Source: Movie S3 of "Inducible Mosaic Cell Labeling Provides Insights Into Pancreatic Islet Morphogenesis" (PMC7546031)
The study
The authors build transgenic tools to label scattered single endocrine cells in the pancreas of living, anaesthetised zebrafish larvae, and use confocal imaging to study cell shape and behaviour during islet formation. Larvae get a Notch inhibitor at 4 days to trigger early differentiation of secondary islet cells, then tamoxifen to switch on the label in some of them.

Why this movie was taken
It is an example from the category "isolated" (isolated or loosely assembled cells), to be compared with cells in clusters of four or more. Larvae are pax6b:GFP; nd:Gal4ER; UAS:LifeActTdT. The opening colour image gives context: green is GFP in all endocrine cells, red is LifeAct-TdTomato, which labels actin, in the mosaically labelled cell; overlap looks yellow. The time series that follows shows the LifeAct channel alone, in grey, as maximum intensity projections of confocal stacks. The paper gives 2 min intervals for its short-interval time lapses; the printed clock ends at 30 min. No scale bar is visible in the two frames checked.

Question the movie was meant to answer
Does the shape or outline of an isolated secondary islet cell change over this period, and if so, where and how?

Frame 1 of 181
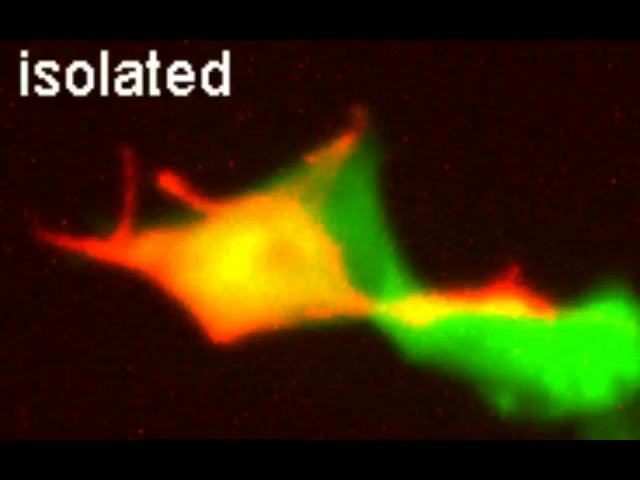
A newly differentiated endocrine cell sits in the pancreas of a living zebrafish larva, loosely joined to its neighbours. Secondary islet cells arise from Notch-responsive progenitors along the pancreatic ducts. Blocking Notch triggers their early differentiation, after which they must leave the duct epithelium and assemble into islets; emerging endocrine cells are known to put out fine actin-rich protrusions as they do so [PMC5818004]. Such movement generally relies on actin: polymerisation pushes out protrusions, adhesions hold them, and actomyosin pulls the body or retracts the process.

pax6b:GFP identifies this cell and its neighbours as endocrine, while mosaic LifeAct-TdTomato reveals the actin-rich outline of this one cell alone. The experiment asks whether that outline changes over about 30 minutes.

The cell is already strongly polarised into several arms rather than rounded or epithelial. On its free side it extends a tapering process with a thin side branch, plus a separate blunt-tipped finger. LifeAct dominates over GFP there, as expected for actin-rich extensions holding little cytoplasm. Another arm runs along an unlabelled endocrine neighbour, and a long, narrow process follows the edge of the adjoining endocrine cells. That long arm bears a small spur and, beyond its thick part, continues as a faint LifeAct thread that runs over the GFP-bright cells. "Isolated" therefore means loosely assembled, although a projection cannot prove contact. The drawn-out, concave edges between arms suggest tension between anchored points. One image cannot show which arms are growing, stable or retracting.

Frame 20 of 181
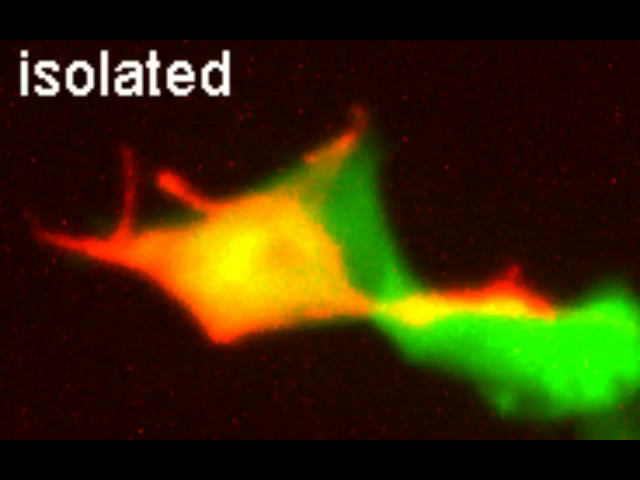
The endocrine cell shows no change here: its branched free process, blunt finger and long arm along the neighbouring endocrine cells all keep the same outline. This opening two-marker view appears to be a single held image, so no biological time has passed, and the sameness is not evidence that the protrusions are stable. Actin-rich protrusions in other migrating cells can grow or retract within minutes, and only the LifeAct time series can test whether these do.

The view does give a baseline. A dimmer, LifeAct-negative endocrine cell fills the space between the labelled cell's body and its arm, and GFP without LifeAct also fringes parts of the labelled cell's margin. The unlabelled neighbour therefore probably lies partly over or under it, which would make the two cells more closely associated than "isolated" implies. Once only LifeAct is shown, that neighbour will be invisible, so movement along this side could be along a cell surface rather than into free space.

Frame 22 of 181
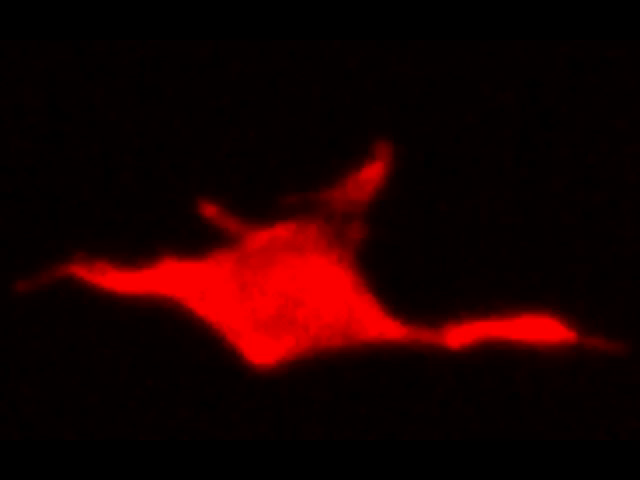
The endocrine cell keeps its basic architecture but carries a different set of fine protrusions, so its thin actin processes are probably remodelled while the thicker arms persist. In this first LifeAct-only view, the side branch of the free process and the spur on the long arm are gone, while the blunt finger remains but looks slightly shorter. A faint thread now extends from the free process. Loss of slender branches fits actin disassembly or retraction, perhaps where adhesion was weak.

The time between the two views is not shown, and position and contrast also differ, so no rate can be read. The faint thread at the tip of the long arm is not new: a similar LifeAct thread already ran over the GFP-bright neighbours in the opening view, so a thread persists, or has re-formed, at this tip while the spur beside it has gone. That arm still joins the body through a narrow, dim neck, with a broader LifeAct-rich stretch beyond. Such a stretch could be an anchored process, but could also belong to a second labelled cell. This view is the baseline for judging later change.

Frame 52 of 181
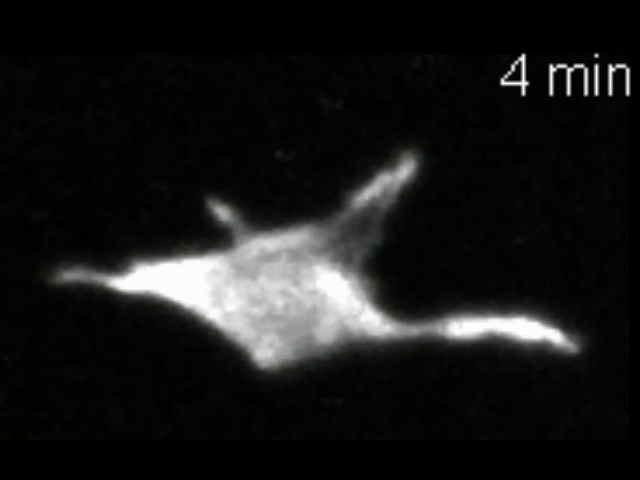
The endocrine cell remodels its protrusions within minutes while its body stays almost in place, so it is exploring or reshaping rather than migrating. The frame-22 view matches the clock's 0 min image and thus starts the series.

The free process loses about a seventh of its reach from the cell centre in the first 2 min. By 4 min its outer stretch has thinned to a terminal thread, while its broad base persists. The long arm's fine tip forks at 2 min and is gone by 4 min, while its thicker shaft persists; a fine filament beside the neighbour-facing arm also appears only at 2 min. Such turnover resembles filopodia probing and retracting, although very thin threads could fade below detection.

The neighbour-facing arm swings outward and opens into a dim web with a LifeAct-rich edge, perhaps a thin lamella stretched along the now unseen neighbour. LifeAct also concentrates at the body near its base, suggesting local actin assembly or cortical contraction; folded membrane could look similar. The blunt finger changes little.

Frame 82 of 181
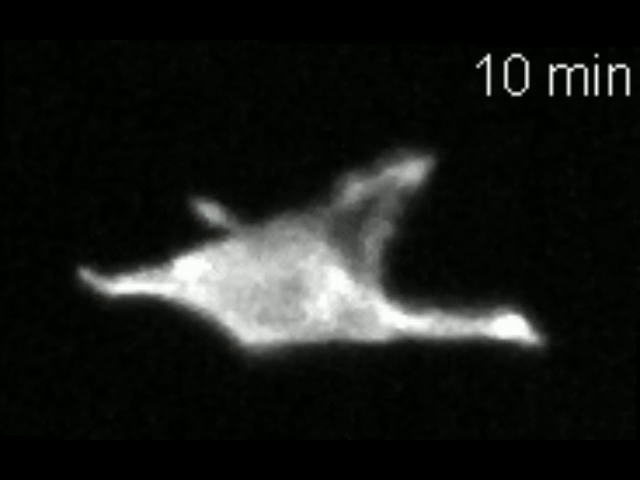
The endocrine cell sends out and withdraws a long filopodium while its body stays put, again probing without travelling. The neighbour-facing arm concentrates LifeAct at its tip at 6 min and projects a straight, thin thread there, longer at 8 min and gone by 10 min. Its lifetime is therefore between 2 and 6 min. This fits a bundled-actin filopodium that failed to make a lasting attachment, though loss of so faint a thread from view is possible.

The arm itself persists, and its dim web now ends in a LifeAct-containing strand running down to the base of the long arm. This strengthens the idea of a thin sheet stretched between two supports, perhaps over the unseen neighbour.

The long arm shortens while its narrow neck thickens and LifeAct gathers in a terminal knob, consistent with contraction or material flowing back. The continuous, thickened neck makes a second labelled cell less likely. The free process thins and its tip draws back between 8 and 10 min; the blunt finger persists.

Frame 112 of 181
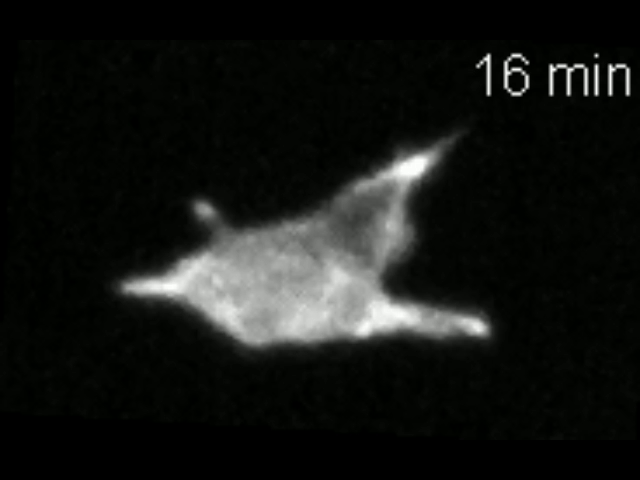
The endocrine cell pulls in two opposite arms while keeping its neighbour-facing arm extended and active, so its overall span shrinks without clear travel of the body. The free process loses its hooked tip and shortens, and the long arm, already shortening earlier, loses about a fifth more of its reach, mainly between 10 and 14 min, as its LifeAct-rich terminal knob shrinks. LifeAct brightens in the body beside the long arm's base, peaking at 14 min, with a smaller rise at the base of the free process; both fall back by 16 min relative to the rest of the body. A rise at both arm bases could be a contractile actomyosin pulse, but myosin is not labelled and retraction had already begun.

The web persists, but its outer edge bears a flap near the tip at 12 min, smooths at 14 min and bulges lower down at 16 min, resembling a ruffling lamella. LifeAct is enriched partway along the arm at 12 to 14 min, where a short, faint filopodium stands out from the arm's opposite margin at 14 min only. By 16 min LifeAct is enriched at the arm's tip instead, and a new tapering filopodium emerges there. Its return to this arm suggests a recurring probing site; whether actin moved there or assembled anew is unclear. The blunt finger narrows to a small knobbed stalk.

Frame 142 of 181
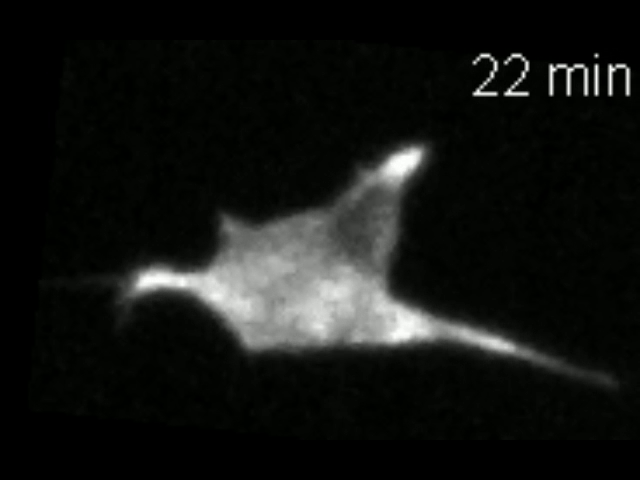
The endocrine cell reverses its earlier shortening: it regrows the long arm, then the free process, while its body again stays nearly in place. From the long arm's LifeAct-rich terminal knob, a thin extension emerges by 18 min and reaches the edge of the field by 20 min. At 22 min it persists with a stronger LifeAct signal along its shaft, perhaps because actin bundling has reinforced it. The knob therefore seems to be a paused tip able to resume growth, not simply the residue of retraction.

The neighbour-facing arm lengthens its filopodium and sprouts a shorter parallel one at 18 min; only the long one remains at 20 min, and it is gone by 22 min. The LifeAct-rich tip and web survive, so loss of the filopodium does not dismantle the arm. Over those last 2 min the free process brightens and sends out two fine branches. This timing could reflect competition for shared actin, or independent local cycles. The blunt finger dwindles to a small cusp.

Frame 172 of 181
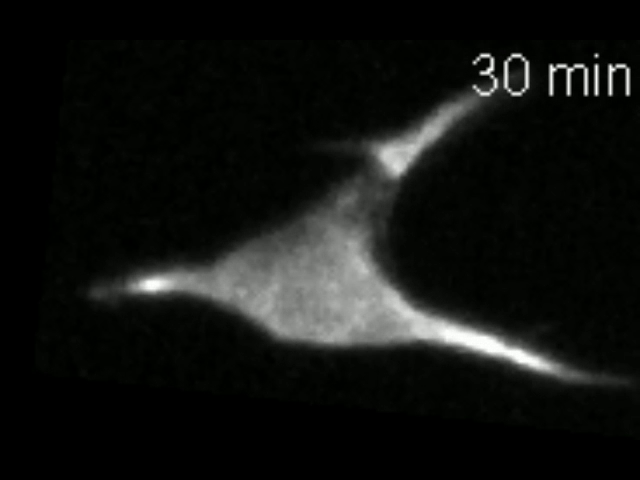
The endocrine cell consolidates into three main arms and smooths its body, and a tip that had probed repeatedly now builds a sturdier process, without clear travel. The LifeAct-rich tip of the neighbour-facing arm, bare at 22 min, sends out a thin extension by 24 min; the next image, at 28 min, shows it longer and thicker, and it is still there at 30 min, its end hidden by the clock. It has been seen over 6 min, which is within the 4 to 8 min that the previous filopodium here could have lasted, so its thickening, not its lifetime, sets it apart. In other larvae, narrow filopodia broaden into sturdier links as endocrine cells draw together [PMC5818004]; whether this one has found a partner or adhesion cannot be seen. A fine side filopodium starts at its base at 28 min and lengthens by 30 min, so probing continues.

The web narrows mostly between 24 and 28 min as the body extends into its base, leaving one concave edge toward the long arm. Tension between anchored arms could draw this curve, but so could the unseen neighbour's surface.

The long arm thickens and gains LifeAct, suggesting actin reinforcement, with fine threads beside its shaft at 28 min. The free process builds on its two new branches: by 24 min the straight one has filled with LifeAct and the bent one is a stub. Its shaft becomes a smoother taper by 28 min, then its tip draws back by 30 min. The blunt finger has been absorbed by 28 min. The outline therefore changes throughout, chiefly at the arms.

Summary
A newly differentiated endocrine cell keeps a multipolar body while extending and withdrawing actin-rich arms, which probably sample its surroundings during islet assembly. pax6b:GFP places it beside other endocrine cells, and mosaic LifeAct reveals its own outline. From 0 to 4 min the outer part of the free process thins and fine threads come and go. The neighbour-facing arm opens into a dim web by 4 min, then projects a filopodium that lasts 2 to 6 min. The long arm shortens steadily from 0 to 16 min, losing about two fifths of its reach, and the free process shortens from about 10 to 20 min. From 18 min the long arm regrows from its LifeAct-rich tip, and the free process follows by 22 min. From 24 to 30 min the neighbour-facing arm builds a thickening extension, the web narrows, the blunt finger is absorbed and the cell settles into three main arms. The body shows little travel, but the images appear realigned (their borders shift and tilt), so slow movement could be hidden. Overall LifeAct signal falls by about a third, so the faintest late threads could be missed.

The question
Yes: this isolated cell's outline changes throughout the 30 minutes, chiefly at its arms. Fine threads on the neighbour-facing arm turn over within 8 min, some within 4, and thicker arms shorten, regrow or thicken over about 5 to 16 min. The body changes less, mainly smoothing and extending into the web's base late on. Frame 22 gives the starting shape, frame 82 (10 min) the web and knobbed long arm, frame 112 (16 min) the shortened cell, and frame 172 (30 min) the regrown, three-armed form. The movie answers clearly for this cell, but only partly for isolated cells in general: it shows one cell, in projection, without a scale bar or a 26 min image, and no clustered cell. Clustered cells in the study's other movies also remodel protrusions. The study's own table gives similar numbers of dynamic events for isolated and clustered cells (means 10.3 and 10.0) but fewer stable filopodia when isolated (0.27 against 3.57).

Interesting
1. The neighbour-facing arm repeatedly grows filopodia from its LifeAct-rich tip (6 to 8 and 16 to 20 min) before a thicker extension appears at 24 to 30 min. This could mean selective stabilisation by adhesion, but the movie ends before that extension clearly outlives its predecessors. The recurrence is clear; stability and cause are guesses. Longer recording, and imaging a cadherin or adhesion reporter with LifeAct, would test it, as would ablating the neighbour.

2. The long arm shortens to a LifeAct-rich tip, regrows from it and becomes a bright shaft, while the free process follows a similar but later cycle. LifeAct brightens at the bases of both arms at 14 min, during retraction, but similar brightening recurs at 20 and 24 min as arms extend, so it is not a simple sign of contraction. Shared actin or whole-cell contraction could link the arms. I am confident of the sequence, less so of coordination. Myosin reporters, faster imaging and local inhibition would help.

3. The web narrows into a smooth concave edge between two arms. It lies where the opening image shows an endocrine neighbour without LifeAct, so the cell may be stretched over that neighbour or held under tension. Confidence is low, because GFP is absent from the series. Two-channel volume imaging and laser cuts would distinguish these.

